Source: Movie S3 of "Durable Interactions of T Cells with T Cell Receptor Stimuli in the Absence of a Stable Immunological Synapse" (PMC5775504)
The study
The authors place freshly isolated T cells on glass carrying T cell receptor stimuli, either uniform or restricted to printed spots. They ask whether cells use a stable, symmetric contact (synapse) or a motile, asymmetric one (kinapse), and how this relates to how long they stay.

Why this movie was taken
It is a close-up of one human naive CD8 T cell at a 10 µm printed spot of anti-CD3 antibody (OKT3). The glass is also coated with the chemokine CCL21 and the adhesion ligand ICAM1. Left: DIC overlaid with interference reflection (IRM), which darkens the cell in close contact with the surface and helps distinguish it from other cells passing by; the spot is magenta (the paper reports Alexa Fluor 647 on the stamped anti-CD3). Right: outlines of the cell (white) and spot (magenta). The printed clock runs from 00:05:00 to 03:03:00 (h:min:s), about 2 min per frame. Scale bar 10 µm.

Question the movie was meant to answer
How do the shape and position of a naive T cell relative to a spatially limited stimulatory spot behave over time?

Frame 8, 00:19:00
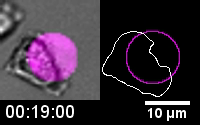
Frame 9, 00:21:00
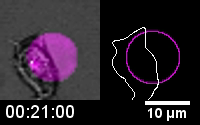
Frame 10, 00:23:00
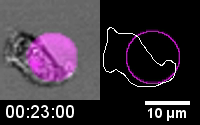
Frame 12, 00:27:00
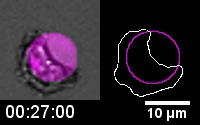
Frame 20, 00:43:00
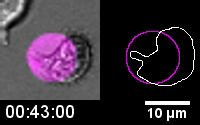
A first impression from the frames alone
Individual swings add up to a net full turn in one rotational sense, including a near-complete orbit in about 35-40 min. The notes treat each swing as a reversal. In sequence, the body goes from the left flank (15-29 min) through the bottom (35 min) to the right flank (43-67 min). It rocks between bottom and right until about 02:01. It then goes right (02:03-02:05), top (02:07-02:15), left (02:19-02:27), lower left (02:31) and bottom to bottom right (02:37-02:41), before stepping back to the left by 02:47. Left-bottom-right-top-left is a net anticlockwise turn, and the only passage over the top is in that sense. A retained cell may therefore orbit its stimulus, with each new front arising beside the last one, rather than flipping at random. Inference: front memory, a handed actomyosin bias, or pushing by neighbours near the spot at 02:03-02:15 could each produce this. One cell and one net turn cannot exclude a random walk on the rim.

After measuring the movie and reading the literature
T cell drifts once around its stimulus spot
Over about 40 minutes one resting human T cell slid most of the way around its 10 µm antibody spot, but this cannot be told from unbiased back-and-forth wandering, and the one cell filmed close up on a bigger spot circles several times in the opposite direction.

First, the test that the claim needs came out against it: corrected for the choice of window, the turn is not distinguishable from randomly signed steps (p 0.11-0.12 on the most favourable measure, 0.33-0.99 on the others). The other needed tests, long full-outline tracks of many cells on 10 µm spots, faster sampling and low density, cannot be run on these files.

What is seen, in one cell: a naive CD8 T cell on a 10 µm anti-CD3 spot swings its body left, bottom, right, and after long rocking over the top, left and bottom. The direction opposite the uncovered part of the spot gains 338° over frames 6-82, of which 299° falls in the 40 minutes from frame 59 to 79. Against this, the off-spot part gives -9° and polar registration also goes clockwise at the ambiguous step, 2:15 to 2:17; the images favour anticlockwise. The window leaves out a clockwise swing of 186° at the start, and the whole-movie net is 0.35-0.39 turn with 44 steps one way and 45 the other.

The other movies argue against handedness. In Movie S4 the one cell on a 20 µm spot circles 4.75 times, with 58 of 59 steps clockwise, so the method finds orbiting when it is present, here in the opposite sense. In Movie S2, 21 naive tracks on 10 µm spots split 12 anticlockwise, 8 clockwise and 1 zero, with mean net 4°. Net angles above 270° occur in 4 of 21, against 4.3 expected. A first count suggested persistence in 6 of 21 tracks, but averaging inflates it; point sampling leaves 2-3 of 16-17, where about 1 is expected, with 1-6 anti-persistent. Weak bouts in a few cells are therefore not excluded.

Neighbours lie beside the cell in 7 of 7 frames at the start of the fast passage. They may contribute, but about 118° of its 286° comes from steps with none in view.

The best explanation is unbiased wandering of a motile contact along the rim of a cell-sized spot. The cause, protrusion with preferential retraction, is the authors' proposal and is untested here.

The nearest paper is the source itself, which states that many naive cells circle the edges of 20 µm spots and shows one. Its Figures 3, 4, S1 and S2 plot no angle. A second paper on T cells at printed spots mentions no circling in the passages read. What remains is one large net turn on a small spot, of a kind already described and within chance.

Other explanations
1. Transient, unhanded persistence (front memory), a short version of edge circling (about 0.15). For: the 40 min run; V autocorrelation +0.13 (p 0.09); one S2 track (spot 20,207) is persistent in 4 of 5 samplings. Against: C and O show none; corrected p 0.11 or higher; most S2 tracks show none and 1-6 of 16-17 are anti-persistent, which marker noise near the spot centre could also cause. Needed and not possible here: long, fast, full-outline tracks of many cells on 10 µm spots.
2. Handed actomyosin bias (below 0.03). Against: the S4 cell is clockwise; S2 naive is 12 to 8 with mean net 4°; the S3 cell starts clockwise. Strictly, n is 1 cell each for S3 and S4. The 5 memory tracks lean clockwise, too few to count.
3. Neighbour pushing or drag (about 0.15, as a contributor at 2:03-2:15). For: neighbours in frames 60-66 (7 of 7), a round cell moving bottom to right as the body moves right to top. Against: about 118° of the 286° of frames 60-79 comes from steps with no neighbour detected; step size 19.3° with and 16.5° without, signed mean 1.4° and 2.0°. A low-density repeat cannot be run.
4. Unwrapping error at 2:15-2:17: O and polar registration go clockwise, V, C and the images anticlockwise; 2 min sampling cannot settle it (about 0.15 that the turn was not completed anticlockwise).
5. Channel flow: reported for S2 naive; not shown for S3. It would bias position, not give a turn (inference).

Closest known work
PMC5775504 (source, opened) is nearest: same cells and assay, edge circling stated for 20 µm spots and shown in S4. Left as new: only that one cell on a 10 µm spot shows a net turn of about 340° in a chosen window, not distinguishable from chance. PMC3954838 (passages opened): CD4 T cells on anti-CD3/CD28 spots in an ICAM-1 field halt, stay for hours and then leave; same substrate idea, no circling in the passages found; its question is asymmetric division. Not opened, abstract openings only: PMC10942803 (C2C12 myoblasts, counterclockwise bias on rings), PMC6527183 (endothelial cells, clockwise bias on rings), PMC12387757 (epithelial cells, clockwise nuclear rotation): population handedness in other cells, which is not seen here. Searches 27-29 and 34-36 showed no paper on angular winding of T cells round stimulatory spots.

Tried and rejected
Early outline filling failed in many frames because the drawn lines have gaps; replaced by dilate-fill-erode with closure at the crop border. The crop clips the cell in some frames, biasing C and O; V uses only the spot. Polar registration (-235° by frame 82) was not used for winding because three steps exceed 120°, but it counts against the turn. Apparent persistence in S2 with 2 min averaging (6 of 21 at p<0.05) was rejected as mostly a product of averaging: simulated walks with no persistence give mean autocorrelation +0.17 when averaged and -0.04 when point sampled. Spot drift excluded: fitted centre varies by about 0.02 px. Neighbour detection is a brightness threshold within the crop and cannot see beyond it.

